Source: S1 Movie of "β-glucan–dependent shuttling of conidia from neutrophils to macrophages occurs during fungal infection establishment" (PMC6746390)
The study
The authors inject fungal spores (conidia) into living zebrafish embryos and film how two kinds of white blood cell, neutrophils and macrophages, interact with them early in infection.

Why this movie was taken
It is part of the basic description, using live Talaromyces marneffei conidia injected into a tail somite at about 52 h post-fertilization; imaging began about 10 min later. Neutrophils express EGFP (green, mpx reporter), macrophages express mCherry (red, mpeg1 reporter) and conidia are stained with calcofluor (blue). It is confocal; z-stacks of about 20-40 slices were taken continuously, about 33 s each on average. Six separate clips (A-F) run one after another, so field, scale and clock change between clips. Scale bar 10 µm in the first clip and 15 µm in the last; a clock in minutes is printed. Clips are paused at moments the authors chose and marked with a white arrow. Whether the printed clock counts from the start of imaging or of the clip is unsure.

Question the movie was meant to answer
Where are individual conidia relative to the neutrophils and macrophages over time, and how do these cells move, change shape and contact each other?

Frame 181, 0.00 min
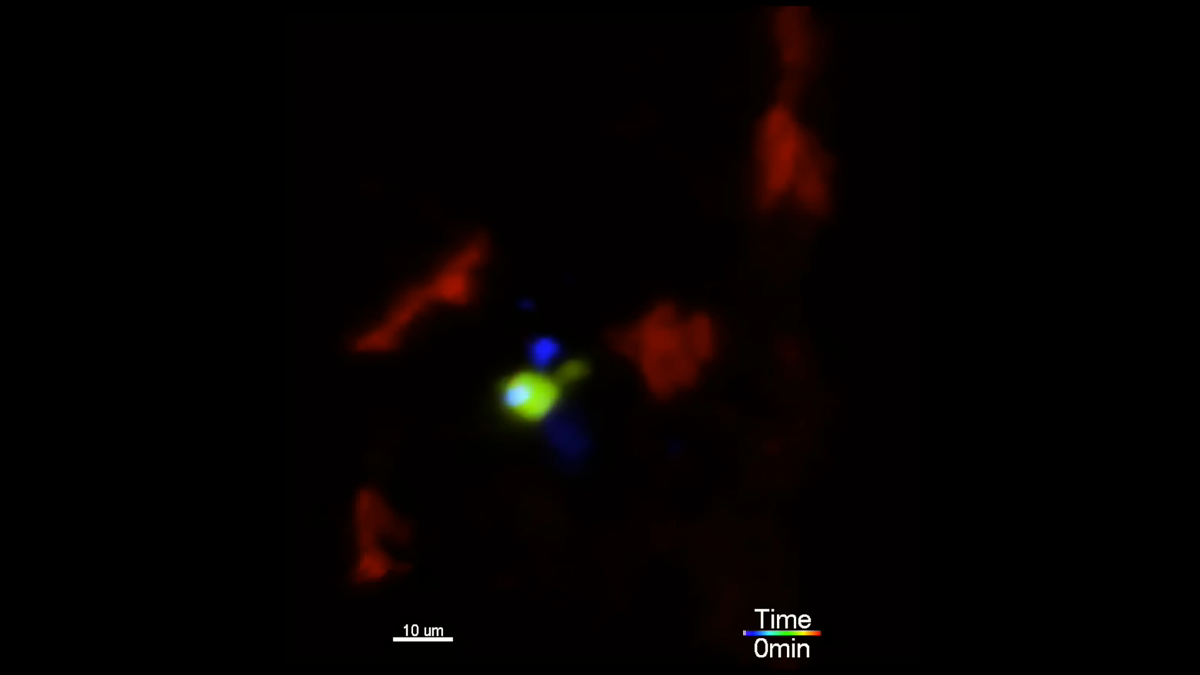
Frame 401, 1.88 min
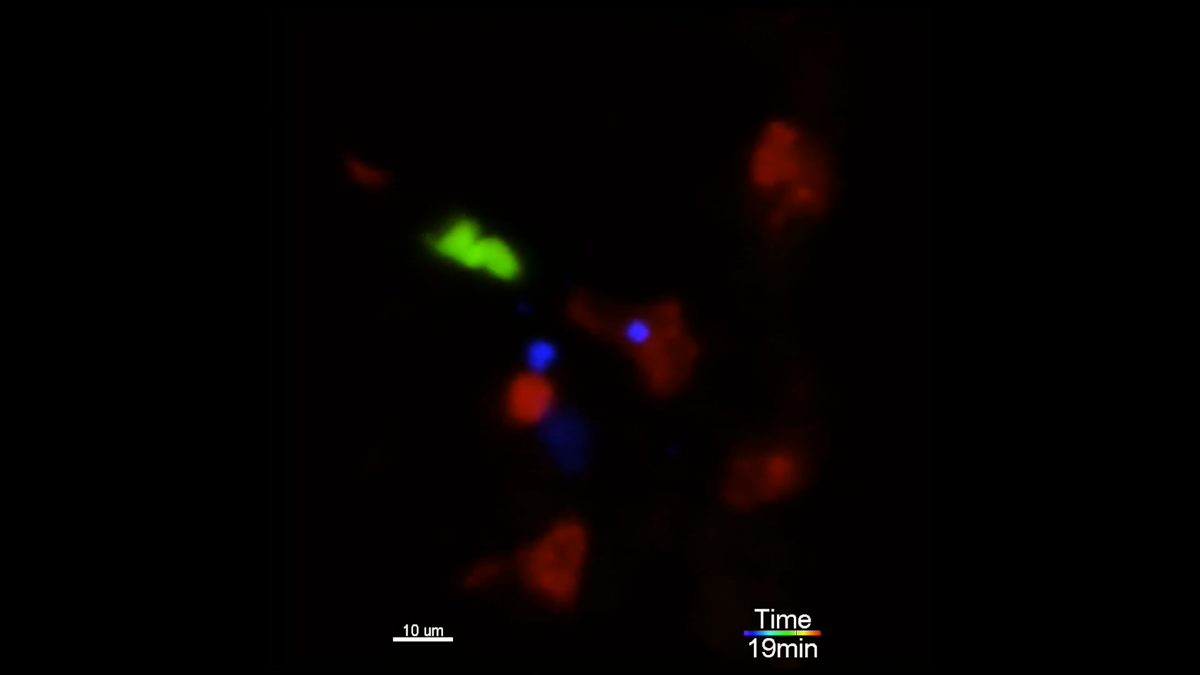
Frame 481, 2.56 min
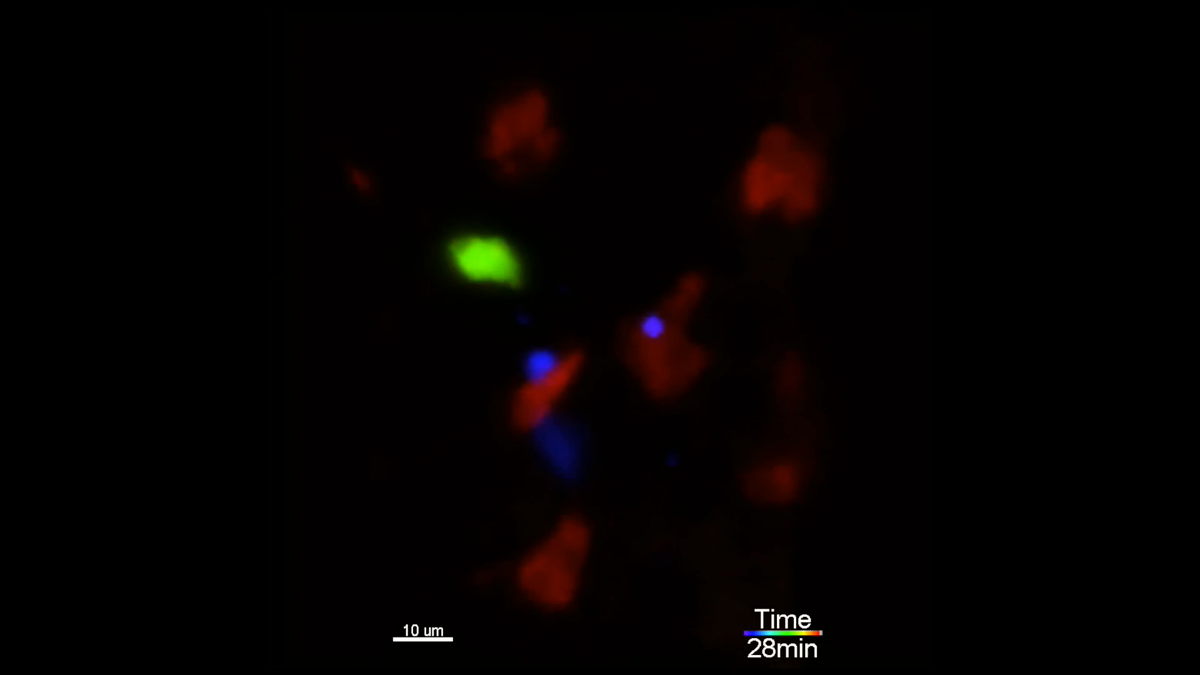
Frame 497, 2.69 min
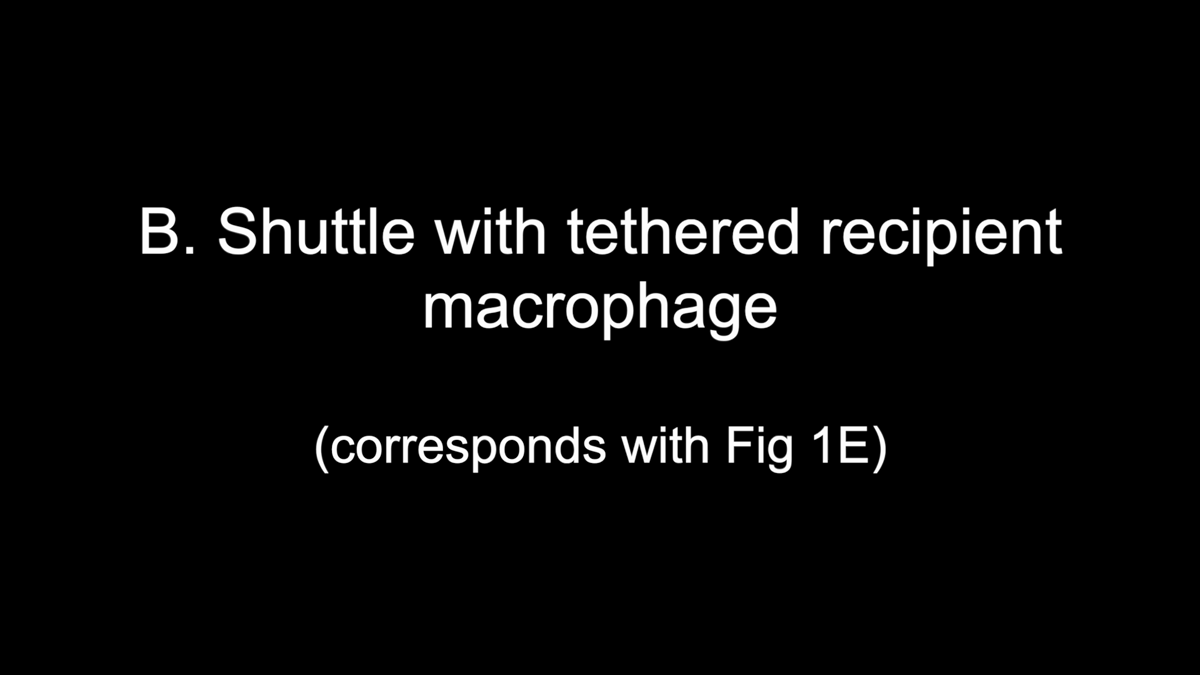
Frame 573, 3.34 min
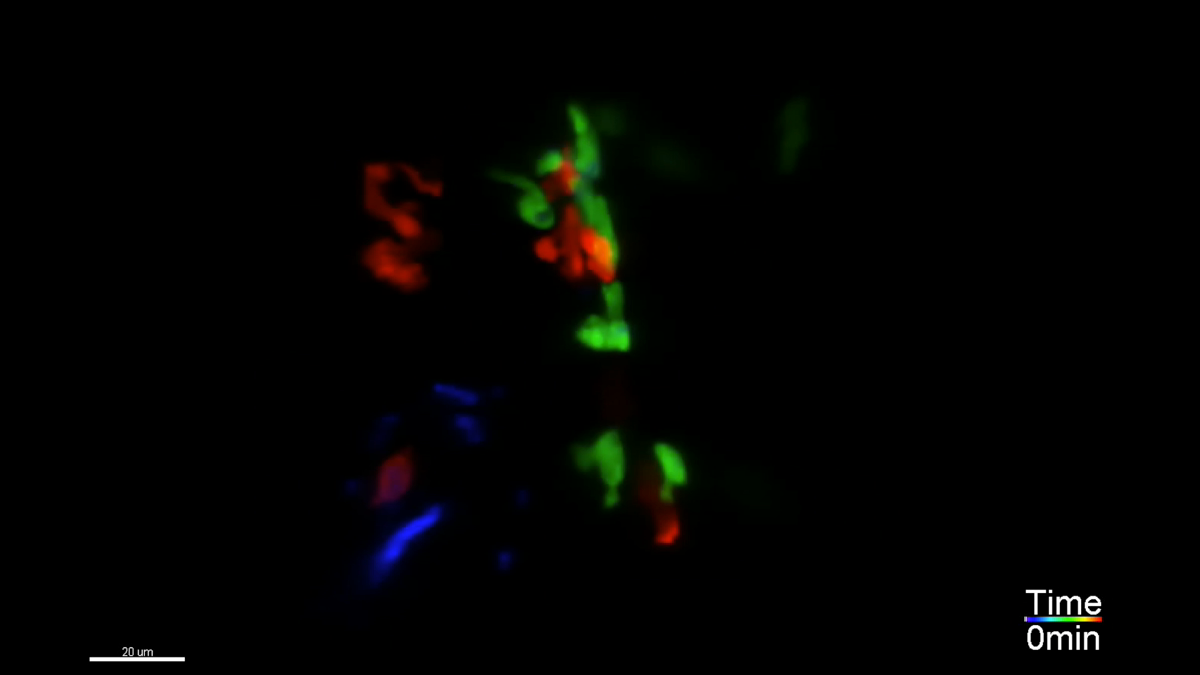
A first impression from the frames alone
Spores may be collected at the neutrophil's rear before handover, as in surface capping. Frames: in A the neutrophil drags its conidium at the trailing edge. In E the load sits opposite the forked pseudopods. In F a spore first seen over the cell body joins the one at the upper rim, and the donor then moves away from that end; both are the spores that cross. Established: amoeboid leukocytes sweep cross-linked surface receptors and bound particles rearward to the uropod. Inference: the transferred spores may be surface-bound or in shallow cups and swept to the rear, so a macrophage takes them without the neutrophil emptying a deep phagosome. This links rim position, tail tethers and donor survival in one mechanism. Turning of the cell in F could mimic the movement.

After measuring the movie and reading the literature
Spores sometimes ride a neutrophil's tail before handover
In 4 of the 8 neutrophils scored, the fungal spore or particle later handed to a macrophage mostly sat at the trailing end of the moving cell, but the idea that it is stuck to the cell surface and swept there is contradicted by the source paper's own tests, which place shuttled particles inside the cell.

The first reader suggested that spores about to be shuttled are bound at the neutrophil surface and swept to its rear. What could not be tested comes first: there is no depth tracking, no rear marker and no myosin block here, and the retained spores in one control field defeated two tracking attempts.

Position was testable. Using only steps before the authors' arrow, the cargo mostly trails in 4 of 8 donors: clip A (7 of 9 steps), clip F (6 of 7 and 3 of 5 for its two shuttled spores), a beta-glucan particle in S5C (5 of 5), and S3d (3 of 4 intervals). Two donors are mixed (D, 8 of 13; S3a) and two show no such tendency (E, 3 of 7; S2F, 5 of 16), both nearly stationary. Over the six donors scored in steps, 37 of 62 are trailing. This is a tendency in some travelling cells, not a rule.

Movement within the cell was seen for one spore in one donor. In F the middle spore closes on the upper one from 36.5 px to contact in about 6 min while the two others stay 47 to 36 px apart. The spots merge, and a turning cell is not fully excluded. Nor does trailing single out the spores that cross: a retained spore in clip C trails in 4 of 7 steps, another in F in 2 of 7.

The mechanism fails. Fig 1B shows clip A's spore inside the sectioned donor. Fig 3 shows donor membrane around shuttled and retained spores, and passing into the macrophage. In mouse cells all 164 shuttled zymosan particles gave an acid-dependent signal above background within the donor, and the authors state that they are not merely adhered. This is close to the first reader's own refuting test, though with zymosan in vitro rather than live conidia in fish.

The authors already propose that the phagosome relocates toward the recipient and suggest uropod involvement. What remains is small: in A the spore first lies at the tip away from the recipient (visible in Fig 1A), and in F it reaches the donor end about when, or before, the recipient is visible there. That hints that the neutrophil's own polarity sets the position in some cases; the cause is untested, and departure from a macrophage holding the spore gives late trailing by geometry alone. Organelles gathering at leukocyte rears are known from abstracts I did not open further.

My verdict: position partly confirmed, surface capping not supported, modest interest.

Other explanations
1. Surface capping or shallow cups (first reader's mechanism), about 5%. For: spores at the rim in F lack the full green hole of the retained spore, which projections can produce. Against: Figs 1B, 3B and 8E. The pHrodo test is mouse zymosan, not live T. marneffei, so a residual chance remains.
2. Relocation toward the recipient macrophage (authors' model, Fig 9B), about 30%. For: in the arrowed transfers I viewed closely the spore faces the recipient at crossing. Against: in A the spore is at the tip away from the recipient at frame 213, also visible in Fig 1A at 3 min; in F the middle spore reaches the upper end by 1761, while recipient red there is seen from about 1781. Dim processes may be missed.
3. Geometry, about 20%: when a macrophage holds a spore the donor can only leave away from it. Explains the late trailing in D and A; not early S5C and S3d before contact.
4. Turning in depth in F: would need the middle spore roughly 40 px out of plane (my estimate); less likely, not excluded.

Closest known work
Nearest and only paper opened (in parts): PMC6746390, the source. Same: phagosome relocation before handover, tethers, uropod suggestion, surface adhesion tested and rejected. Left as new: only the direction of travel measurement (4 of 8 donors trailing) and the early trailing in A before contact.
Not opened, abstracts in search results only: PMC8184920, lysosomes move to the uropod of motile cells; PMC13503823, endo-lysosomes at the T-cell uropod; PMC2965768, HIV Gag at uropods that form contacts with target T cells; PMC3022012, rituximab concentrated on B-cell uropods and taken by macrophages.

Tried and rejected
Rear position as a rule: rejected (4 of 8 donors; 37/62 steps). My earlier count of 41/66 included a few steps at or after the arrow and had some shifted frame labels; replaced. Rear position as a mark of transferred spores: not supported, since of two usable retained spores one trails 4/7 and one 2/7. S2F retained spores: tracking failed twice, figures discarded. S3b, S3c: blue centroid caught stray signal, not scored. Surface capping: rejected on the source's Figs 1B, 3B and 8E.

